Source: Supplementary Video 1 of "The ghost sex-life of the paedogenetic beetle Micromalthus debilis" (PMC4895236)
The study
Micromalthus debilis is a tiny wood-boring beetle that reproduces as larvae, without mating, and adults are rarely seen. The authors kept colonies in oak logs collected in Wisconsin, USA, warmed them over about a month to a daily peak of 55 °C (night minimum 20 °C) to induce adults, then counted, sexed, watched and dissected them.

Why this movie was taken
It is part of the record of adult behaviour. It shows small dark adult beetles on a piece of reddish-brown wood, filmed with a digital camera attached to a dissecting-microscope eyepiece, giving a round field with dark corners. The paper cites it for newly emerged females; whether any male is in view is not stated. There is one panel, ordinary light and no fluorescent marker. No clock or scale bar is visible in the two frames supplied; frame interval, magnification and colony are not given for this clip. About two thirds of the frames are repeats.

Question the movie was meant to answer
What do heat-induced adults do on the wood surface soon after emergence, and how, if at all, do they interact?

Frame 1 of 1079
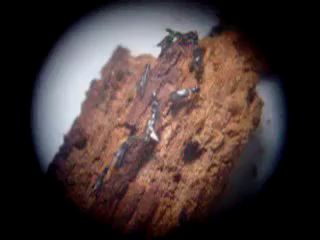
Adult Micromalthus beetles have reached the outer surface of decayed wood, a stage their lineage rarely produces. From other work, this species lives mainly as larvae that tunnel in rotting wood and bear daughters without mating or ever becoming adult. Sustained heat diverts some larvae into pupation and winged adulthood, perhaps an old escape route from a failing log. Whether these adults still disperse, court or mate successfully is doubtful, so the movie asks what they do once outside and whether they respond to one another.

At least half a dozen slender, dark adults appear to be exposed here, their shiny bodies suggesting that the cuticle has already hardened and darkened. Several lie separately along the wood grain, two rest close together near the middle without clear contact, and others seem to crowd at the projecting tip, where individuals cannot be separated. That crowding could reflect climbing to a take-off point, attraction to other beetles, or simply a shared exit route. The dark cavities nearby may be gallery openings, though ordinary decay could also make them.

The paper identifies newly emerged females, but sex cannot be read at this resolution. One frame cannot show walking, wing use or courtship, and nothing here shows mating.

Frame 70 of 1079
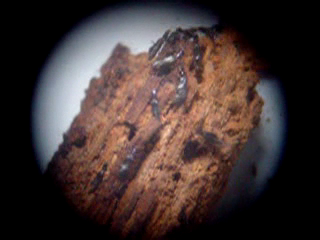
The adults are actively walking, and much of the traffic leads to the projecting tip. One climbs along the edge and joins the crowd there. Another leaves the middle, passes the large cavity and climbs the far flank to the tip. The crowd is therefore fed at least partly by arrivals from elsewhere on the wood. This fits pre-dispersal climbing toward light or an edge, though attraction to other beetles could do the same. Traffic also runs the other way: one beetle comes down from the tip and then turns, near a neighbour that swings in place from across the grain to along it.

The long central body was really two beetles, correcting my first note: one stays put while the other leaves. The stayer may be resting, trapped or dead. Beetles pass very close to it and separate, with no mounting or sustained pairing visible, so these look like chance encounters. No open wings or take-off can be made out.

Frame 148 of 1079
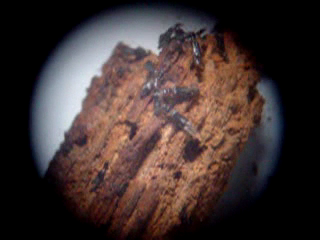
Traffic now turns inward, and about four adults meet midway up the slope. One comes from beside the large cavity toward the middle. Another climbs the groove and draws up alongside a nearly stationary beetle, while a broad-bodied one above swings across the grain and then heads downhill. This one meets the cavity beetle roughly head-on. Both then turn, ending with their front ends pointing into the same knot of bodies. The stationary beetle shifts only slightly once its neighbour arrives, from its own movement or a nudge.

Short-range scent or antennal touch could have drawn them together, but shared paths along ridges and grooves would also cause such collisions. Bodies overlap at the end, so brief contact is likely. No sustained mounting or genital coupling is resolved.

At the tip, the crowd spreads along the edge, and a beetle reaches the neighbouring, previously bare projection. This favours edge searching over simple accumulation at one point. I see no take-off.

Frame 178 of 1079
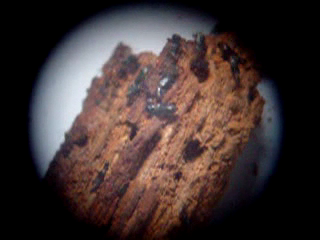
Two broad-bodied adults in the midslope knot stay engaged as the group loosens, so this meeting lasts longer than the passing collisions seen earlier. They part slightly, then both turn across the grain. The upper one pivots around its front end, its abdomen swinging upslope, until its head reaches the other's front end. By the end it points down onto the forebody of its partner, which stays turned across the grain. This fits mutual inspection, probably by antennal touch and contact scent as in many beetles, though jostling for footing is possible. Neither mounts and their abdomen tips stay apart, so I see no mating; two females could behave this way.

The other knot members separate along the neighbouring groove and edge. The tip crowd also thins: individuals become distinct, and at least one heads down the far flank, then partly turns back near another. This weakens the idea of a stable aggregation and supports restless edge searching. No open wings or take-off are visible, though some beetles may have slipped behind the edge.

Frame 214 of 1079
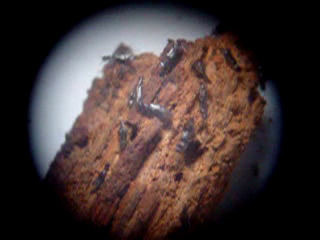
The meeting runs on from head to tail and then ends without mating. The upper beetle of the pair moves its front end along its crosswise partner from forebody to flank, reaches the abdomen tip and lingers there from about frame 185 to 200. Only then does it walk on to the large cavity, turning at its rim. Working along a body to its rear looks more like inspection than a blocked path. Touching or smelling the abdomen could reveal sex or receptivity, as in other beetles, but jostling remains possible. The partner barely shifts, its rear showing paired pale strips that may be wing tips. At its other end a slender beetle stays against its front, probably head to head. I see no mounting.

Another beetle closes in behind the departing one and a third comes down after it, a loose file that could reflect following of contact or scent, or simply a shared easy route. Along the other edge, a beetle leaves the knot and descends to the small cavity. This downward traffic further weakens simple upward climbing. One beetle on the neighbouring projection reaches past its rim, which suggests edge probing; no take-off is visible. The lone beetle low on the slope stays put despite the traffic.

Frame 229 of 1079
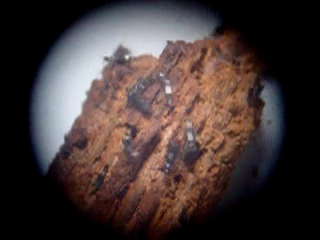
The adults now explore shelter as well as edges. The loose file closes up, and its leader moves off beside the large cavity. The second beetle goes head first into the cavity and is gone from view by the end, with the third close behind, now at the rim. The cavity is therefore probably deep enough to hide a beetle, making a gallery mouth more plausible, though a decay pit would also serve. Entering darkness argues against a fixed drive toward light. The close following could rest on touch or scent, but a shared groove would also channel them.

The crosswise beetle and its slender neighbour stay front to front, while the crosswise one's abdomen swings away from the groove. Another beetle descends from the tip and ends beside the slender one's far end, extending the chain without mounting. The tip is nearly bare, with some beetles down the slope and others apparently over the far flank. A brief pale streak there could be a wing, but no take-off is resolved.

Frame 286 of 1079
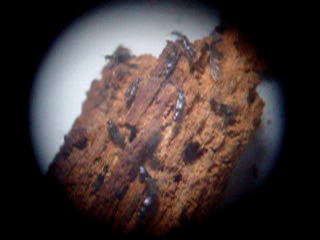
The cavity serves as a brief stop, not a refuge: within about ten frames a beetle stands at its rim with its narrow front end upslope, so it probably turned inside, and it then walks clear. The other two adults of the file lie side by side just below, so all three are probably accounted for and none need have stayed hidden.

The long chain, including the front-to-front pair, then breaks up without mounting. Some members climb again to the tip, where one now reaches its forebody past the edge; one settles head upslope in the upper groove; others go downslope, ending with two almost end to end, by contact or following. Adults also come in from the far flank. Repeated meeting and parting fits brief contact checks, probably antennal, within restless local search, rather than pair formation.

Near the tip, one adult probably opens a hind wing. A see-through sheet spreads to its side, then swings back and lies behind the body as a clear, apparently veined paddle until the end. This fits a hind wing left unfolded beyond the short wing covers typical of this species. Preparation for flight or slow folding is possible, but wing beating and take-off are not resolved. The lone low beetle remains still.

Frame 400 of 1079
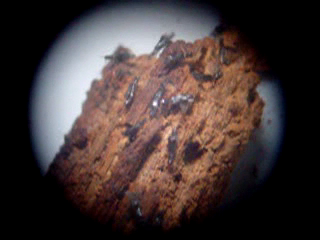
The adults alternate pauses with brief encounters, and two of them now carry hind wings outside their covers. The adult near the tip keeps its translucent wing laid back, hardly moving, until about frame 371, so this is a lasting posture rather than a flick.

The clearest meeting again ends without mating. A beetle from the far flank and one in the middle come end to end across the grain. One soon leaves, while the other, probably the far-flank beetle, holds its crosswise stance as traffic passes. It shows a pale streak, then a translucent flap at its side, more likely its own displaced wing than a second beetle. By the end a walker stops beside its inner end, and the two bodies may touch. Staying put suggests resting or waiting, and being a recognised mate is not needed to explain the visits.

Another adult swings in against the lone low beetle, the two bodies overlap briefly, and by about 343 the site empties, one walking upslope and the other lost from view. The lone beetle was probably resting rather than trapped or dead, as I first allowed; touch may have roused it. Another beetle climbs past the settled adult in the upper groove, which does not move. The tip refills, spreads out, then rearranges, and one beetle extends past the rim, but I see no take-off.

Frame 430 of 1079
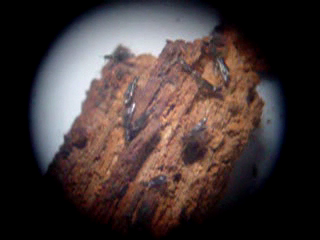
The midslope meeting again dissolves without mating, and the crosswise beetle walks off with a hind wing still outside its covers. Its visitor climbs away toward the tip. The crosswise beetle then swings downslope, the flap standing out from its side, dull at first, then glinting as the body turns, and still faintly visible as it reaches the large cavity. The wing is not seen to beat, so incomplete folding fits better than a start of flight. The beetle ends with its front end apparently over the cavity rim, so adults still probe dark openings between bouts of walking.

The climbing visitor meets a beetle near the tip, and two adults soon lie end to end across the ridge, holding that line while others move. Another comes down from the tip edge and settles close behind the long-resting groove beetle, which does not respond visibly. Such lingering alignments suggest tolerance or contact inspection, though narrow ridges and grooves could impose them. The outer tip is left nearly bare, with no take-off resolved.

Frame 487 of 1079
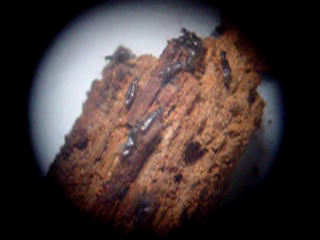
The adults reverse direction again, so downslope walking is an excursion, not a departure. The beetle that had settled behind the resting groove adult leaves downslope and probably joins a brief knot low on the wood. The knot loosens, and beetles climb back up the central groove until three form a loose file. The leader apparently reaches the tip, which refills with a tight crowd. Renewed recruitment fits attraction to the edge or light, but the close spacing leaves trail-following or contact open; the groove alone could also channel them.

The end-to-end pair near the tip separates early without mounting. One member probably joins the beetle on the far flank, but that meeting also ends and one adult remains there alone. The cavity beetle skirts the hole and continues downslope, so this visit was inspection, not sheltering. Its pale wing flap still stands out beside the rim and below it, so the wing is not quickly refolded, yet the beetle walks freely. The groove adult stays put throughout, showing that activity differs sharply between individuals. A pale strip at the tip may again be wing, but no take-off is resolved.

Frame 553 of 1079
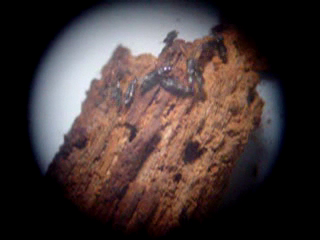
The adults gather at the upper edge, then regroup into face-to-flank meetings, so the climb again leads to search and contact rather than departure. The climbers and the low straggler all leave the lower slope. One climber presses close against the long-resting groove adult, which still does not respond, so close passage alone is not enough to rouse it.

Three adults then line up nearly parallel below the tip, narrow front ends upslope, and pause. Shared orientation to light, the edge or gravity would explain this, though parallel ridges could impose it. The middle one breaks rank, swinging its front end across the grain and then slightly downslope toward two adults on the far side, while its rear stays against the neighbour it left. This again fits contact inspection; I see no mounting.

The beetle on the neighbouring projection comes down and stops alongside the groove adult, leaving that edge bare. The tip crowd thins to one adult reaching past the rim. No wing beating or take-off is resolved.

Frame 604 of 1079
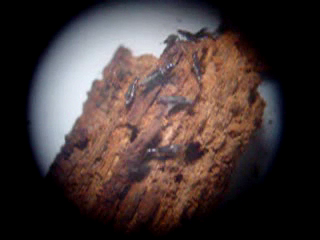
The adults split again into downslope walkers and edge searchers, and the walkers look linked. The beetle that broke rank below the tip completes its turn and walks head first downslope, touches the rim of the large cavity, turns across the grain and enters the shadowed groove. A second leaves the neighbouring row shortly after, goes to the same rim, turns the same way and closes on the first until they lie nearly end to end. The first then moves on ahead. Retracing even the detour fits following by scent, touch or sight, though the hole and slope could deflect both walkers alike.

The beetle beside the long-resting groove adult slips behind it, lingers end to end, then crosses to the middle. The groove adult still does not respond, so contact at one end brings neither pairing nor retreat. The departing beetle ends with a pale side flap, perhaps a loosened hind wing, though motion blur could mimic it.

Far-flank adults climb to the tip rim and line up near the beetle already there, renewing the edge search. I see no mounting or take-off.

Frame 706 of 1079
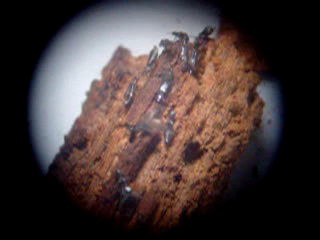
The adults again shift from edge gathering to face-to-face contact, and one opens its hind wings. Two beetles below the tip meet at right angles, then separate without mounting. One, probably the crosswise member, turns its front end downslope and pauses. A climber from lower down reaches that front end, apparently head to head, then slips to one side while the pauser barely moves. This fits brief antennal inspection, though the pauser may simply block a shared path.

Just below, a beetle that climbed back from the groove, probably the second of the recent walkers, lies across the grain with its head at the small cavity and its rear against the climber. As the climber pulls away, around frame 697, pale, blurred, see-through patches appear on both sides of its body and persist, changing shape, to the end. Two moving hind wings are the likeliest reading. Contact, crowding or preparation for flight may have prompted them; the beat cannot be resolved, and the beetle stays on the wood.

Two tip adults remain side by side, again without mounting, one briefly showing a pale rear flap. The low walker has turned back upslope, another excursion rather than departure. The groove adult still rests.

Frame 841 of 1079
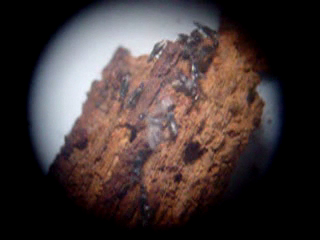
The beetle at the small cavity keeps its hind wings open throughout, so the opening was no passing flick. Two translucent wings extend to either side of its narrow body while it barely leaves its spot, and a pale spike near its front is probably a raised wing cover. The wings turn sharp, as around frames 715 to 725 and 751 to 755, then smeared, while the nearby groove beetle stays sharp, so it is probably fanning in bouts, though the beat cannot be resolved. Flight-muscle warm-up, drying or scent release are possible; so is failure to fold the wings. A slender neighbour ends alongside, without mounting.

Below the tip, another adult stops across the grain while two tip beetles converge on one end, probably head to head. Their knot later changes membership, again fitting contact checks.

The groove adult finally shifts and tilts, from about frame 821, after a beetle comes down from the neighbouring projection, so it was probably resting, not unresponsive. Low walkers pause, then form a loose file. The tip crowds and thins, but I see no take-off.

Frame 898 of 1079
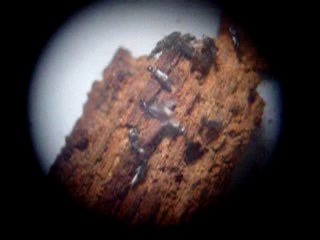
The wing-opening beetle begins to draw its hind wings back without flying, and its rear meets a neighbour's. Both wings stay spread to either side until it turns. They then swing back over its body and partly close, so permanent failure to fold looks less likely. Beetles draw the wings back first and then tuck them with repeated abdomen movements, taking 4 to 6 seconds even in a tiny featherwing beetle [PMC7536412], so this may be folding or a pause between fanning bouts.

Its neighbour turns head outward, its rear under one open wing from about frame 859 to 885, and after a short parting ends close behind it again. Rear-to-rear contact is likely, but the wing hides both abdomen tips, so coupling is neither seen nor excluded; crowding would also explain it.

The long-resting groove adult and its visitor have left the upper groove, confirming rest. One of them probably walks down past the small cavity. A member of the knot below the tip crosses the far flank to the large cavity, while others pack into a dense crowd along the rim. One adult appears on the wood beyond the tip; walking is likeliest, as no flight is resolved.

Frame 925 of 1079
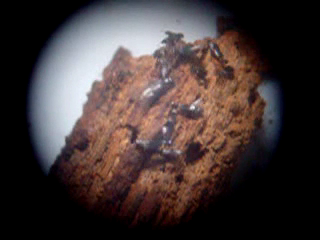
The wing-opening beetle and its neighbour separate quickly, so any rear contact did not become lasting coupling. They briefly form a line, then the neighbour walks downslope toward the large cavity and turns back to meet the low groove walkers. The wing-opener turns upslope and settles flank to flank with the adult below the tip. Its hind wings first lie narrow along its back, then fan out again, streaked and smeared, from about frame 913 to 923, and are drawn in once more by the end. Folding is thus interrupted rather than steady; a fresh fanning bout or repeated attempts to tuck the wings would both fit. The adult beside it probably climbs into the tip crowd, and the wing-opener ends following it, head upslope. Neither mounts.

The beetle near the large cavity climbs back, pauses and swings across the grain. A climber from the low group then reaches its front end, probably for antennal inspection, though they may simply have met on a shared path. Other low walkers converge on the groove junction.

The tip crowd reaches farther past the rim, consistent with edge searching, but I see no take-off.

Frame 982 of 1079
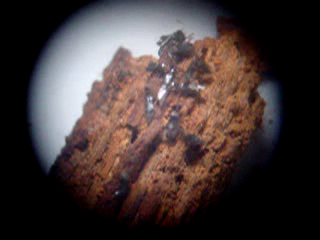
The adults split again into walkers and settlers, and contact seems to depend on walkers running into the settlers. The wing-opening beetle swings across the grain, then back with its head upslope, and stops below the tip. Its pale rear narrows, consistent with nearly completed wing folding, though glare on the cuticle could add to it. A crosswise beetle brings one end, probably its head, to the wing-opener's flank and stays there, while a slender climber stops near its rear. Such checks by touch or scent would not require a mate, and neither mounts.

A climber leaves the groove junction and settles mid-slope, its broad rear showing pale patches. This could be a swollen abdomen or loosely folded wings. A far-flank beetle walks down to the large cavity, turns at its rim rather than staying there, and ends near the settler's rear; I see no coupling. Another walks down the shadowed groove toward the low wood.

The tip crowd stays packed along the rim, again without visible take-off.

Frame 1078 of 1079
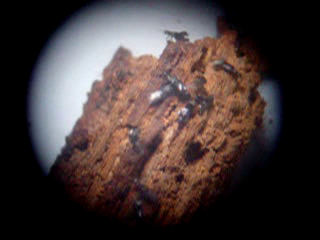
The tip crowd breaks up by walking rather than flight, and its members spread over the far flank and slope until one or a few remain across the rim. One adult climbing the tip edge briefly holds up a thin, translucent strip, probably a hind wing, but stays on the wood. Meanwhile, beetles below line up nearly parallel, heads mostly upslope, then regroup. Two cross and overlap briefly, and by the end a broad, pale-rumped adult has its front end against another's flank, with two or more others close by. This again fits inspection by touch or scent, though a crowded path could force it. Neither aligns its abdomen with the other's, so I see no coupling.

On the far flank, two adults meet so closely that they make one fan-shaped outline, then walk apart within a few frames, another short contact. A lone adult with a pale rear lies there at the end. Others pass the large cavity and reach low wood.

Over the whole movie, these adults search edges, probe holes, rest and repeatedly contact one another. At least two leave hind wings unfolded, but neither mating nor take-off is resolved. Unknown sexes prevent calling this failed courtship.

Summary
Micromalthus lives mainly as wood-boring larvae that reproduce without mating; sustained heat diverts some into winged adults. Here those adults walk, climb, probe and rest on the wood, with no frame interval to convert frames to time. At frame 1, several lie along the slope while others crowd at the tip. The tip crowd gains climbers by frame 70, thins by 229, refills by 487, thins by 553, packs along the rim through much of 770–982 and mostly disperses on foot by 1078. Light, height or neighbours could draw them there. Between climbs, beetles meet in knots and chains (148–229, 400–430, 706, 1078), probably checking each other by antennal touch or scent, then part. Some inspect cavities, and at least one probably enters briefly (about 225–239). Others rest: a low beetle stays until about 341, and a groove adult from about 265 to 820. Hind wings are left unfolded more than once: one adult near the tip (about 245–371), another with a side flap (about 299–461), and one that opens both wings at 697, probably fans them, and draws them in by stages until 982. None is seen to fly.

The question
The movie answers partly. It clearly shows that the exposed adults are active: they climb to and leave the edge (70, 487, 1078), probe or enter cavities (225–239), rest for long periods, and in at least two cases leave hind wings unfolded. They also interact, meeting head to head, flank to flank or end to end, sometimes lingering (178–200, 430, 859–903, 982), but narrow paths could cause some of this. Whether they recognise sex or kin is not shown. I resolve no sustained mounting, genital coupling or take-off. Overlap, blur, the hidden far side and an open wing covering two abdomen tips (859–885) limit that negative. Sexes and time since emergence cannot be read, so the movie cannot show failed courtship or loss of mating.

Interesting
1. The tip crowd repeatedly forms and dissolves. This could be edge or light search before dispersal, or mutual attraction. I am confident of the turnover, unsure of the cause. Testing single and grouped beetles on symmetrical wood with movable light would separate these.

2. One adult opens its hind wings just after its rear meets a passing climber (697), keeps them spread past 841, and folds them only after fanning out again (913–923); two others carry wings exposed for long stretches while walking or resting. This could be flight preparation, scent fanning, or slow folding under short wing covers. The opening is clear; the function and the trigger are guesses. High-speed video, thorax temperature and tethered-flight tests would help.

3. One beetle works along a partner from forebody to abdomen tip and lingers there (178–200), and a later walker retraces another's detour by the large cavity (583–603), yet all part. Residual sexual or social recognition, or following by scent, is possible, but with low confidence because grooves channel traffic. Marked, sexed pairs on flat wood, with solvent-washed dummies and antennal removal as tests of contact scent, would show whether contacts exceed chance.

